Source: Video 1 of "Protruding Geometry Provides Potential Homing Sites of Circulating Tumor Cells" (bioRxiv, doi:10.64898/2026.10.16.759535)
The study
The authors perfuse suspended tumor cells through PDMS-on-glass chips with branching channels, sharp corners, curved segments and narrowings, and film how the cells behave under flow. The channels are 100 µm deep and have no endothelial lining.

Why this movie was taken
It records cells under continuous perfusion at a sharp-corner/branching region of the chip. Left, bright-field; right, green fluorescence (488 nm). Cells carry LifeAct-GFP, which labels filamentous actin; the methods indicate NCI-H69 human small-cell lung cancer cells, but the caption does not name the line. No knockdown is mentioned. The caption says both panels show the same field, but the framing looks different, so do not assume they match point for point. The methods give a flow of 20 µL/min and 2 million cells/mL. Recorded with a smartphone on the microscope at 30 fps and shown at 5× speed; no clock or scale bar is visible in the frames supplied, and flow direction is not stated for this movie.

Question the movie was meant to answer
How do the cells and their actin-labelled material behave around the channel corners under flow, in position, shape and amount over time?

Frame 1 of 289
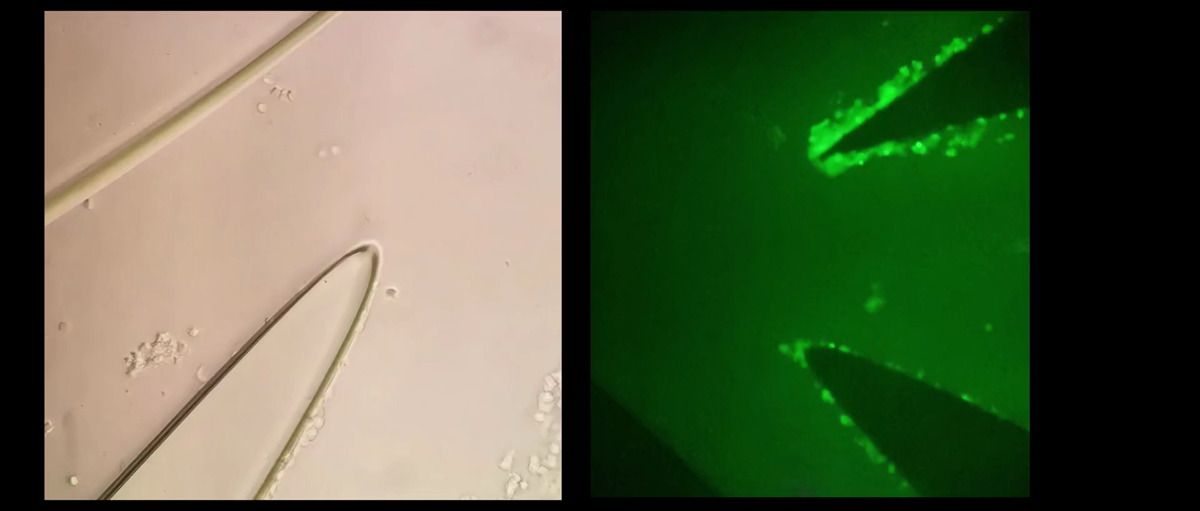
Tumor cells shed into blood must survive shear and stop somewhere before they can seed a metastasis. Here that problem is reduced to suspended cells, probably NCI-H69 small-cell lung cancer cells, carried past bare PDMS-on-glass walls with no endothelium to offer selectin or integrin ligands. Arrest must therefore rest on flow geometry, nonspecific or protein-mediated sticking, and cell-cell cohesion; NCI-H69 is known to grow as floating aggregates. LifeAct-GFP reports filamentous actin, largely the cortex that helps a rounded cell resist deformation, but at this magnification it mostly shows where cells and their remnants are.

The system is already loaded. Cells line both flanks of the wedge-shaped dividers, and one wedge carries a thick, nearly continuous coat, densest at its tip, while the other holds a small tip cluster and scattered cells. If the tips face upstream, which is not stated, flow would split there and slow locally, delivering cells to the wall; captured cells could then catch others. Bright-field shows rounded single cells and clumps away from the walls too, so corners are not the only resting places. The diffuse signal filling the lumen may be out-of-focus light or fluorescence in the medium. One frame cannot separate firmly attached cells from passing ones; the movie will test whether these deposits hold, grow, deform or shed.

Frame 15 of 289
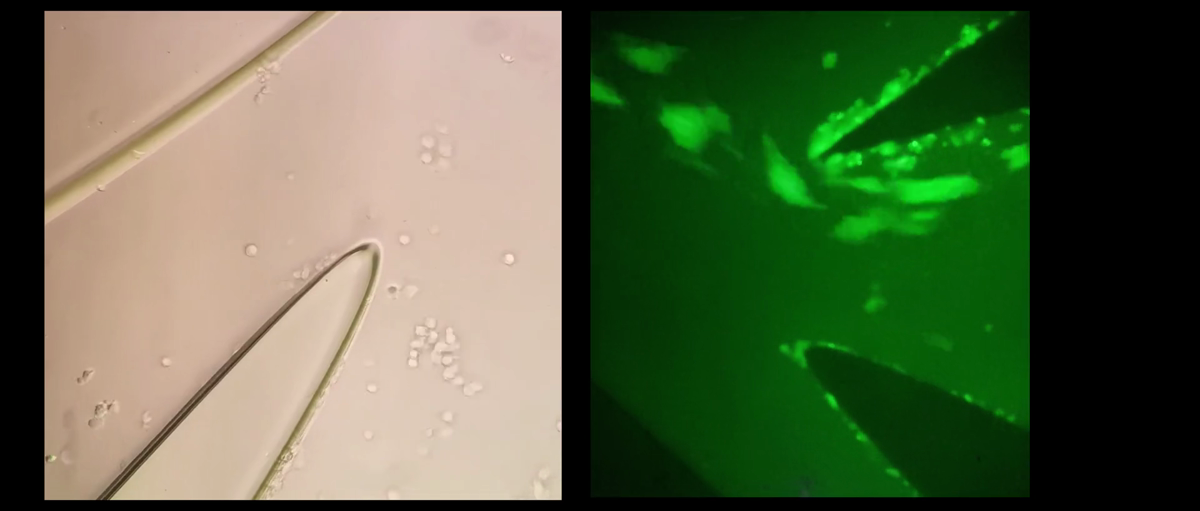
Flow now brings a burst of tumor cells and clusters past the thickly coated wedge, most of them in transit rather than arrested. The lumen beside it is nearly clear at first; then LifeAct-GFP-bearing bodies appear within a few frames and curve around the tip. Their spindle shapes follow the streamlines and are best read as motion during the exposure, not cells stretching their actin cortex. Arrival in bursts probably reflects a suspension that has clumped or settled upstream, as the cohesive clusters in bright-field suggest.

The tip coat survives this passage, so its cells are held more firmly than passing ones, though no new capture is clear. Deposits thin slightly on the less coated wedge's outer flank, hinting that weakly held cells are shed.

One correction: the large bright-field clump I suggested was resting was mobile. It appears to drift away from the tip along the divider, which would support tips facing upstream, though panel alignment is uncertain.

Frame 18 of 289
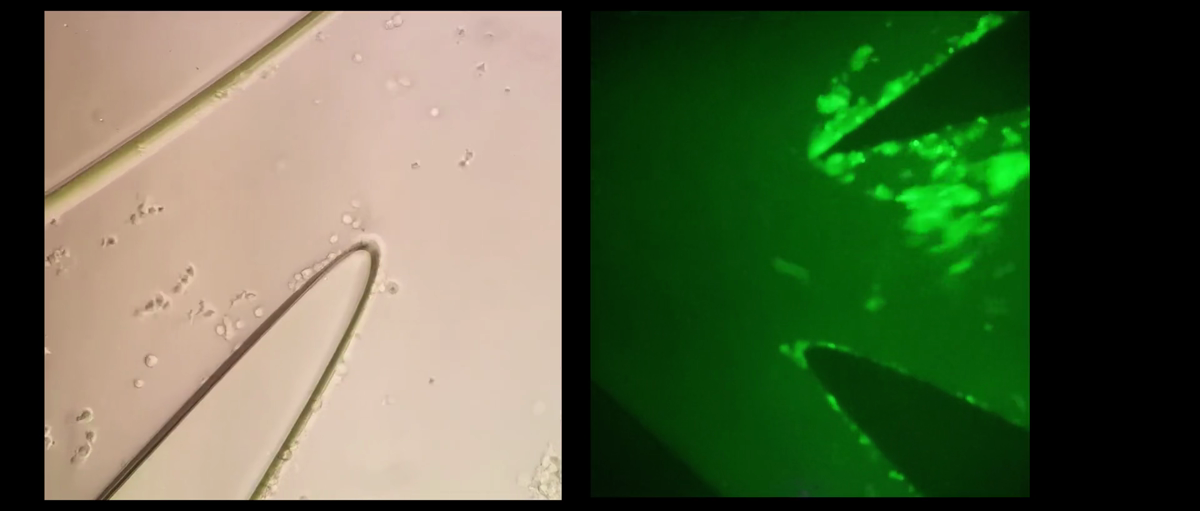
The tip is dividing the burst of tumor cells between two branches, which now supports tips facing upstream in the LifeAct-GFP field too. The main aggregates sweep past the tip into the passage between the wedges, and the lumen behind them empties, so this was a discrete pulse. A smaller cluster instead approaches the coated outer flank, slows, and separates into a leading piece that continues along the branch and a trailing piece beside the coat. Diverging flow probably pulls its loosely joined cells apart.

On the inner flank, another small group creeps forward in ever shorter steps and comes to lie among the coating cells. Slow near-wall flow or contact with arrested cells could explain this; so could a general drop in flow, since the mid-channel aggregate also smears less by the end. Capture is therefore possible but unproven.

The tip coat holds, and a lone mid-lumen cell or clump stays put throughout, probably stuck to the floor or ceiling.

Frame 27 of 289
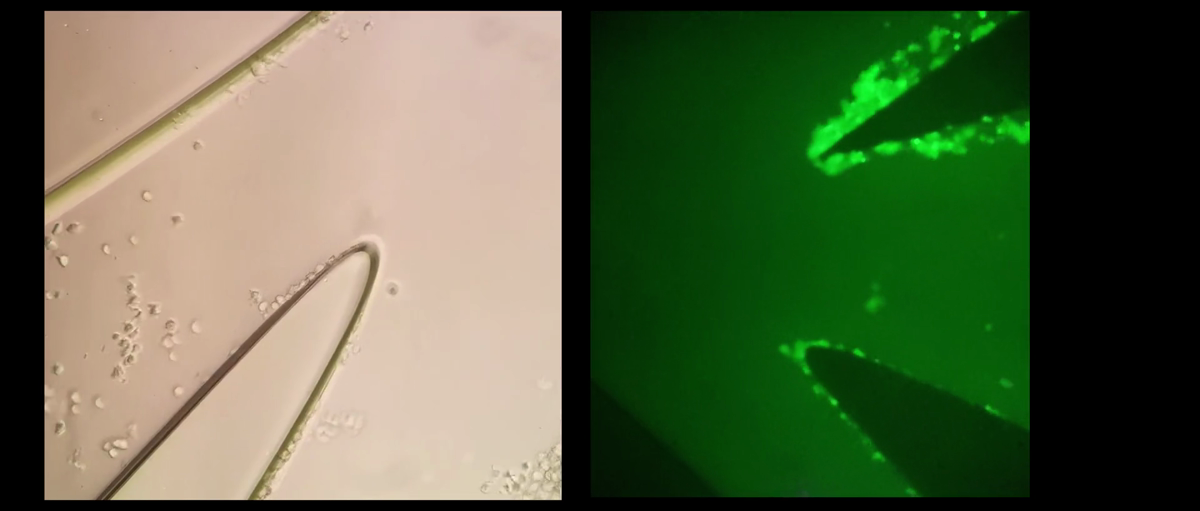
The arrested coat is now capturing tumor cells, so it is itself acting as an adhesive surface. A second pulse splits around the tip, and most of its cells sweep on, but part joins the outer flank as a bulging mound. The mound then holds, creeping slightly downstream and flattening toward the wall, as expected if shear drags loosely joined cells over one another while cohesive contacts keep them attached. Cell-cell adhesion is the likely glue, although trapping in slow near-wall flow could contribute.

A fall in flow alone does not explain this: a smeared cluster still crosses the lumen near the other wedge while the mound stays put. The extra LifeAct-GFP there reports added cells; actin assembly need not have changed.

On the inner flank, clumps now remain in place, strengthening the earlier case for capture; some of the aggregate I described as sweeping past probably stayed. The less coated wedge gains at most a few cells near its tip, consistent with existing deposits promoting further capture.

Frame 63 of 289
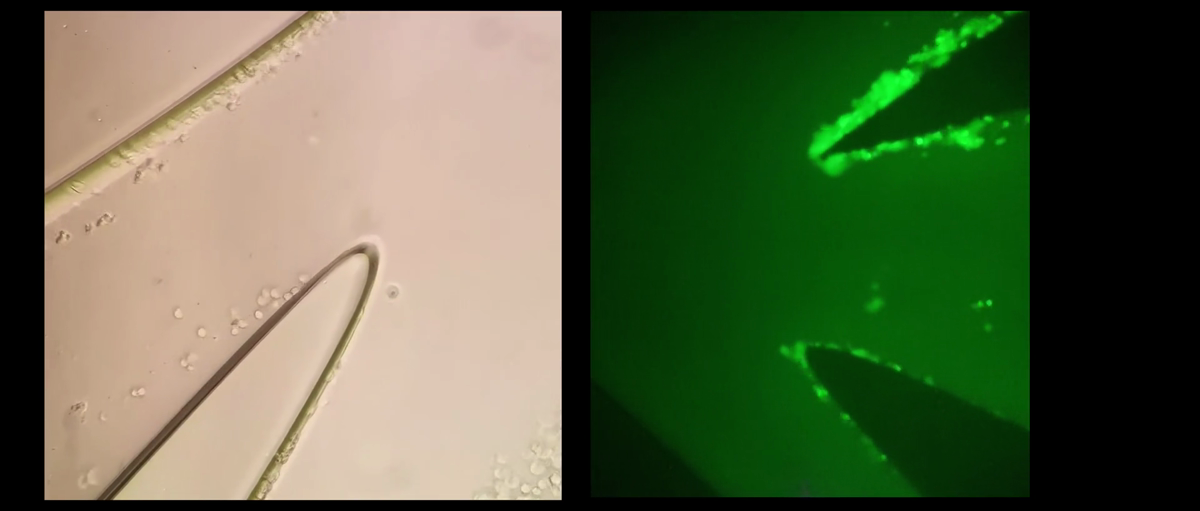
Shear is now remodelling the arrested coat, and part of that deformation is reversible. On the coated wedge's outer flank the captured mound compacts into a smoother layer, while on its inner flank a clump creeps along the wall and the farthest deposit largely disappears. Loosely held cells thus slide or shed while tip cells stay, so the lower LifeAct-GFP area probably reflects packing and cell loss, not actin disassembly.

On the less coated wedge's outer flank, a small clump slides downstream, gains cells as a cluster sweeps past, then draws back about one cell width toward the tip by frame 63. Cells farther along the same wall do not move back, so local backflow explains this poorly. A stretched link to the tip cells, such as a membrane tether or extracellular strand, is likelier; in other adhesion systems, tethers that elongate reversibly help cells stay attached under changing drag [PMC4256016].

Contact alone does not ensure capture: one cluster passes over the coated tip and is gone soon after, and in bright-field another touches the bare tip briefly. Two or three small, bright cells or fragments move slowly downstream between the wedges. In bright-field, the straight divider wall gains a ragged row of cells, so arrest is not confined to tips, while most of the loose mid-channel group clears.

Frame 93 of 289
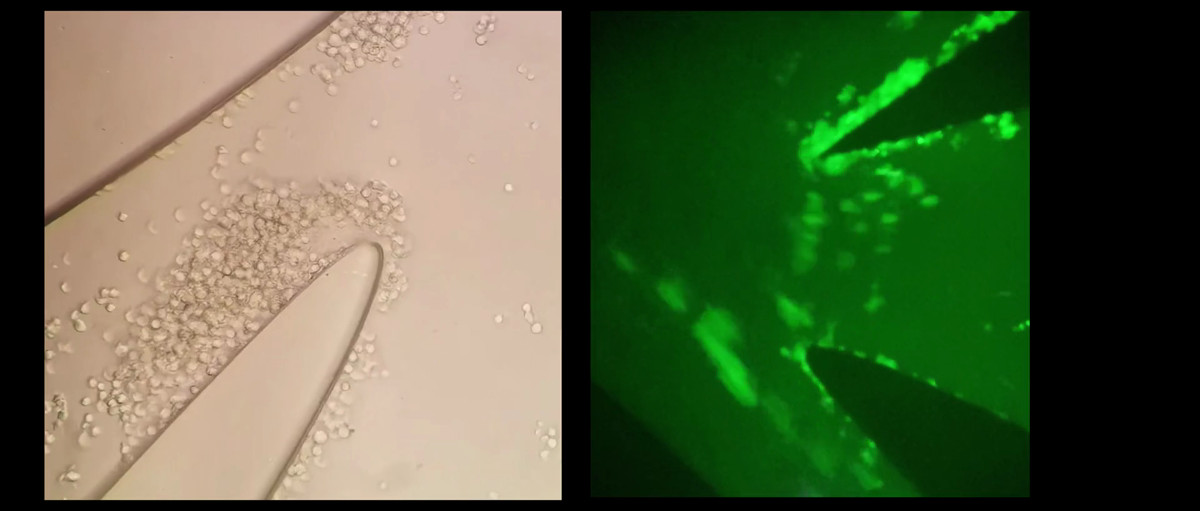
A new pulse of clustered tumor cells is now testing the deposits, after a lull in which the LifeAct-GFP-bearing coats mostly held. Early in that lull, the small clump on the less coated wedge's outer flank keeps drawing back toward the tip, then stops, while a cell farther along the same wall drifts downstream. That opposite motion strengthens the case for a slowly relaxing elastic link. Small groups arrive first, then larger ones. Some enter the passage between the wedges as separate bodies, while a large elongated aggregate takes the branch beyond the less coated wedge. New material lies at the coated tip and beside the less coated wedge, but whether it will stay is unknown. The lone mid-lumen clump withstands the pulse, so it is probably stuck to the floor or ceiling.

In bright-field, a burst of cells first crosses both sides of the divider tip. One frame later the focus has changed and thick layers line the straight wall and both divider flanks, so part of the buildup was not seen. Within three more frames the mass swings around the tip: the outer flank is nearly stripped, most of the straight wall clears, and hundreds of rounded cells pile beside the tip, then slide along the branch side. Cells moving together this far form a cohesive but poorly anchored pile, perhaps driven by flow shifting between branches.

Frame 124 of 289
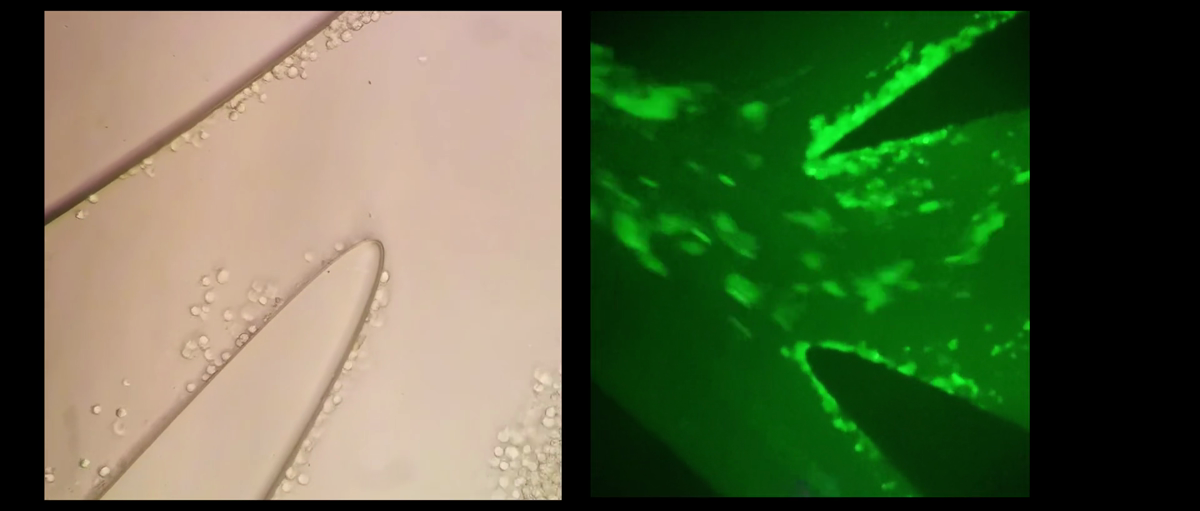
The suspension keeps arriving in pulses, and the inner flanks facing the passage between the wedges are now keeping part of it. The previous pulse clears quickly: its large aggregate and the cluster beside the less coated wedge are gone, while the material just inside the coated tip stays. Smaller groups follow, one breaking around the less coated tip, and the flank behind it goes from scattered cells to a nearly continuous LifeAct-GFP-bearing layer that survives the next lull. The coated wedge's inner layer also thickens. Slower flow there and contact with arrested cells probably both help. By contrast, clumps riding the outer flank are soon gone, with little net gain.

In bright-field, the pile slides away from the tip along the divider, its tip end emptying first, and leaves sparse cells at the wall. Early on, the thin layer on the divider's other flank moves the opposite way, one to two cell widths back toward the tip, keeping its order. The mass is therefore turning about the tip rather than washing off both walls at once, as expected if flow favours one branch or if the cells are linked around the tip. The opposite wall regains a row of cells, so occupancy there is renewable rather than permanent.

A much larger burst now enters, spread across the lumen; its fate is unknown.

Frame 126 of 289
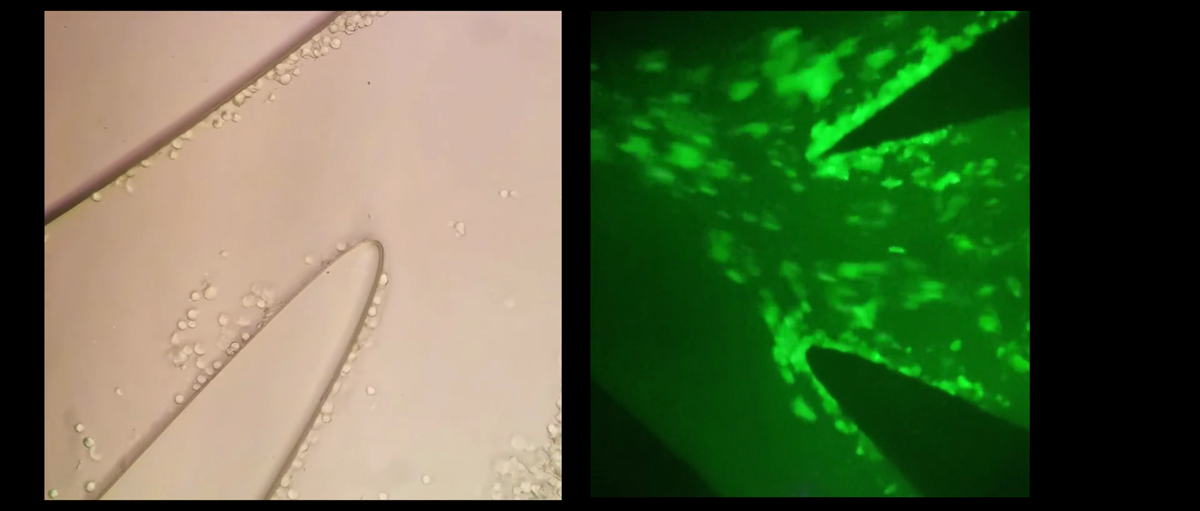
The burst is being divided among three routes, and its clusters are now reaching the less coated wedge, whose tip was a weak collector until now. Clusters approaching along the lumen's far side bunch around that tip and onto its outer flank, with LifeAct-GFP-bearing bodies less smeared than those upstream. That fits cells slowing where flow divides, though two frames cannot separate capture from a brief pause. Many other groups fill the passage between the wedges.

What is probably one large aggregate moves toward the coated wedge's outer branch without visibly breaking up, changing from a long band to a shorter, lobed mass. Decelerating flow could compress it along its path, but tumbling and reduced motion smear would look similar, so this is not evidence of actin-driven contraction. The coat itself holds, with no clear gain yet.

In bright-field, the displaced pile continues to leave while the loose group beside the tip creeps downstream, so drag still slowly moves poorly anchored cells.

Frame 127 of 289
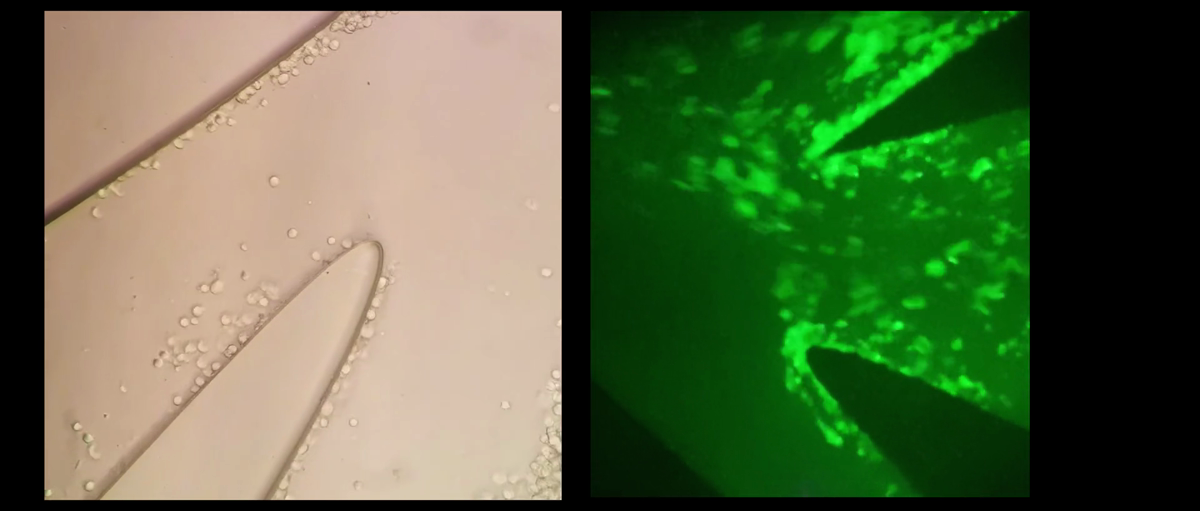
The less coated wedge is now holding part of the burst for at least another frame, so its tip cells are more than a one-frame pause, though lasting capture is unproven. LifeAct-GFP-bearing cells still cap the tip in a more compact group, while the clump beside the outer flank has probably slid downstream and now trails as a strand near the wall. Drag appears to draw loose clusters along the divider while contacts keep some cells together.

Upstream, the next clusters converge toward the opening between the wedges, still as separate groups. What is probably the large aggregate moves on past the coated wedge and lies more parallel to its wall. Reorientation in shear explains that better than compression or actin remodelling. The coat itself shows no clear gain.

In bright-field, single cells newly appear near the tip, while the loose group beside it largely stays, with small rearrangements.

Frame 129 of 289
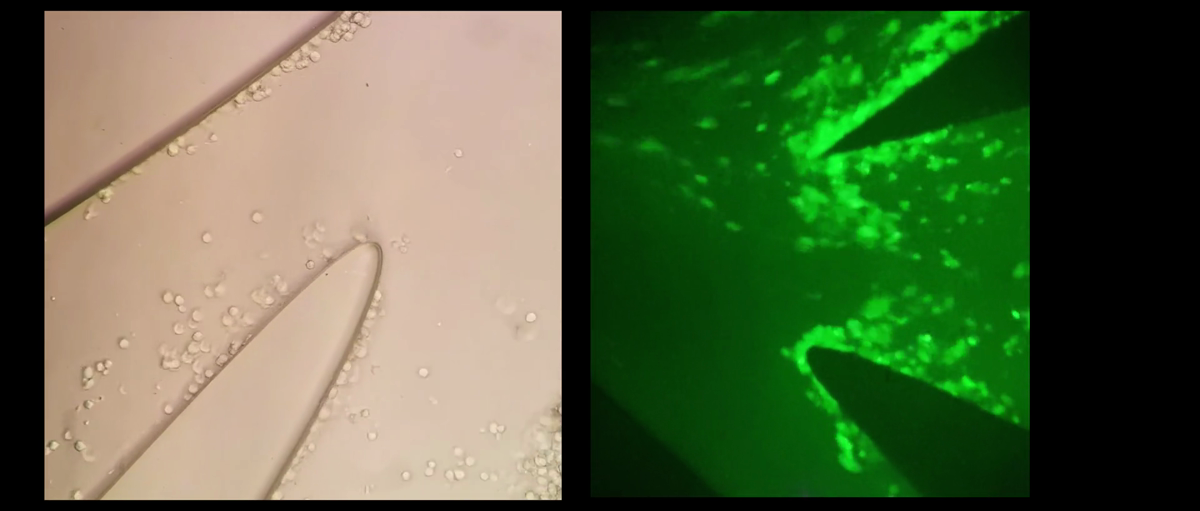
The incoming clusters are slowing and packing together at the coated wedge. Groups that were separate upstream gather just inside its tip as a loose, branching mass, which by the end appears joined to the inner layer by a narrow bridge. Arrested cells may be catching newcomers through cohesive contacts, but overlap at different depths could look the same. The mass takes a shorter step in the second frame interval, yet so does the free cluster near the other wedge, and LifeAct-GFP-bearing bodies smear less overall; a general fall in flow probably contributes, so capture is unproven.

At the less coated wedge, the tip cap thins while cells trail along both flanks and the outer strand slides downstream into a small terminal clump. This weakens my earlier reading of tip holding: much of that group was only delayed.

In bright-field, small groups appear on both sides of the tip, while the loose flank pile shows almost no net movement, edging back toward the tip and then forward again. Drag there is therefore weak or briefly balanced.

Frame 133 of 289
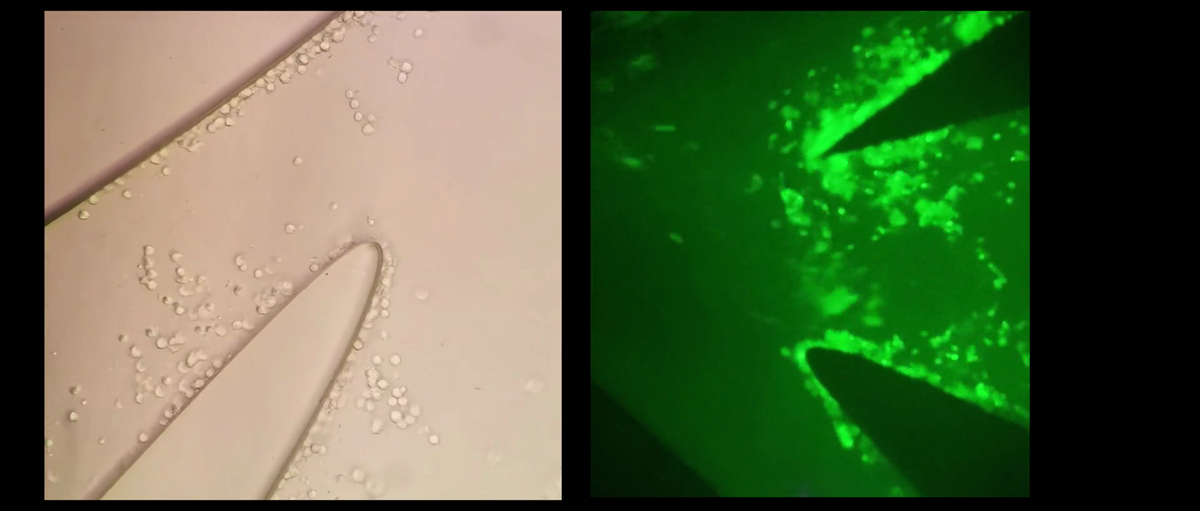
Branching flow is now pulling an incoming tumor-cell aggregate apart across the opening between the wedges. A large, loose mass enters from upstream, widens across the flow, then becomes two lobes joined only by scattered cells. The lobe nearer the coated wedge slows while its partner keeps pace toward the less coated tip, so this speed difference probably strains weak cell-cell contacts.

The unequal slowing corrects my emphasis on a general fall in flow. Clumps just inside the coated tip also take ever shorter steps, and the one against the coat is nearly stationary, strengthening the case for capture. Slow flow near the floor or wall remains an alternative, because the faster lobe is blurrier and may travel at another depth. The earlier branching mass has separated into clumps, so its bridge was not a lasting connection throughout.

The terminal clump on the less coated outer flank holds. In bright-field, the straight-wall row thickens, a group of rounded cells appears on the divider's other flank, and the loose pile disperses further into single cells and short chains.

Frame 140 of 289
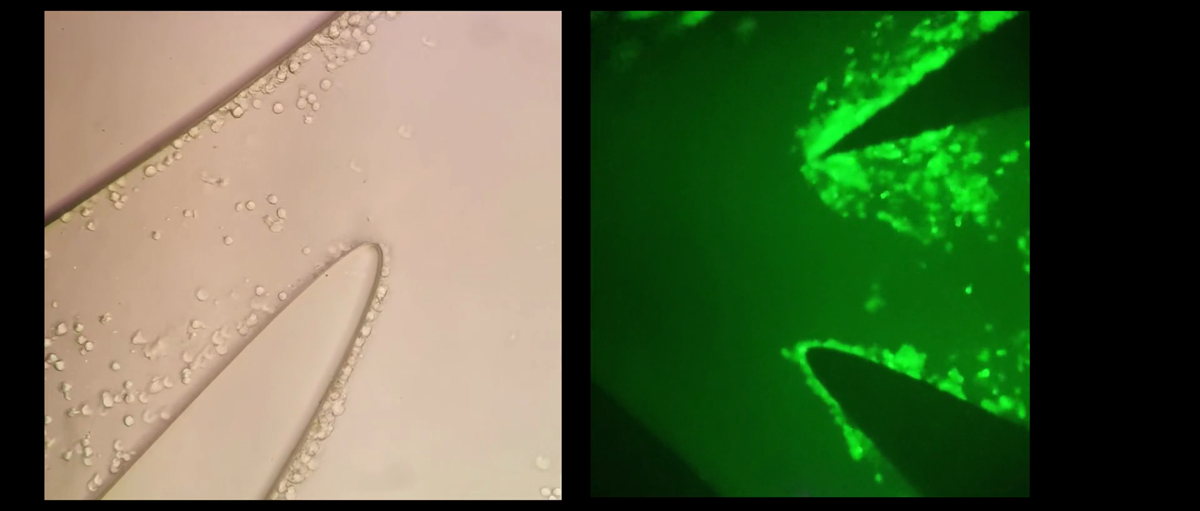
The two lobes of the torn aggregate now meet different fates, so position across the passage is separating cells held up from cells carried on. The fast lobe near the less coated wedge leaves downstream, clearing mid-passage. The slower lobe's cells join the clumps inside the coated tip, forming a porous, fan-shaped network that advances in shrinking steps while the clump nearest the tip stays put. Cohesive contacts probably let anchored cells restrain the network, but a small, apparently separate mid-passage cell slows similarly. I therefore discounted a general fall in flow too quickly; drag near the floor is another possibility.

On the less coated inner flank, a LifeAct-GFP-bearing clump slides along the wall, then nearly stalls, so arrest there can follow sliding. The lone mid-lumen clump again persists after the lobe passes.

In bright-field, the loose group beside the divider gives way to a denser row along its wall, suggesting some cells were retained. The opposite pile continues downstream.

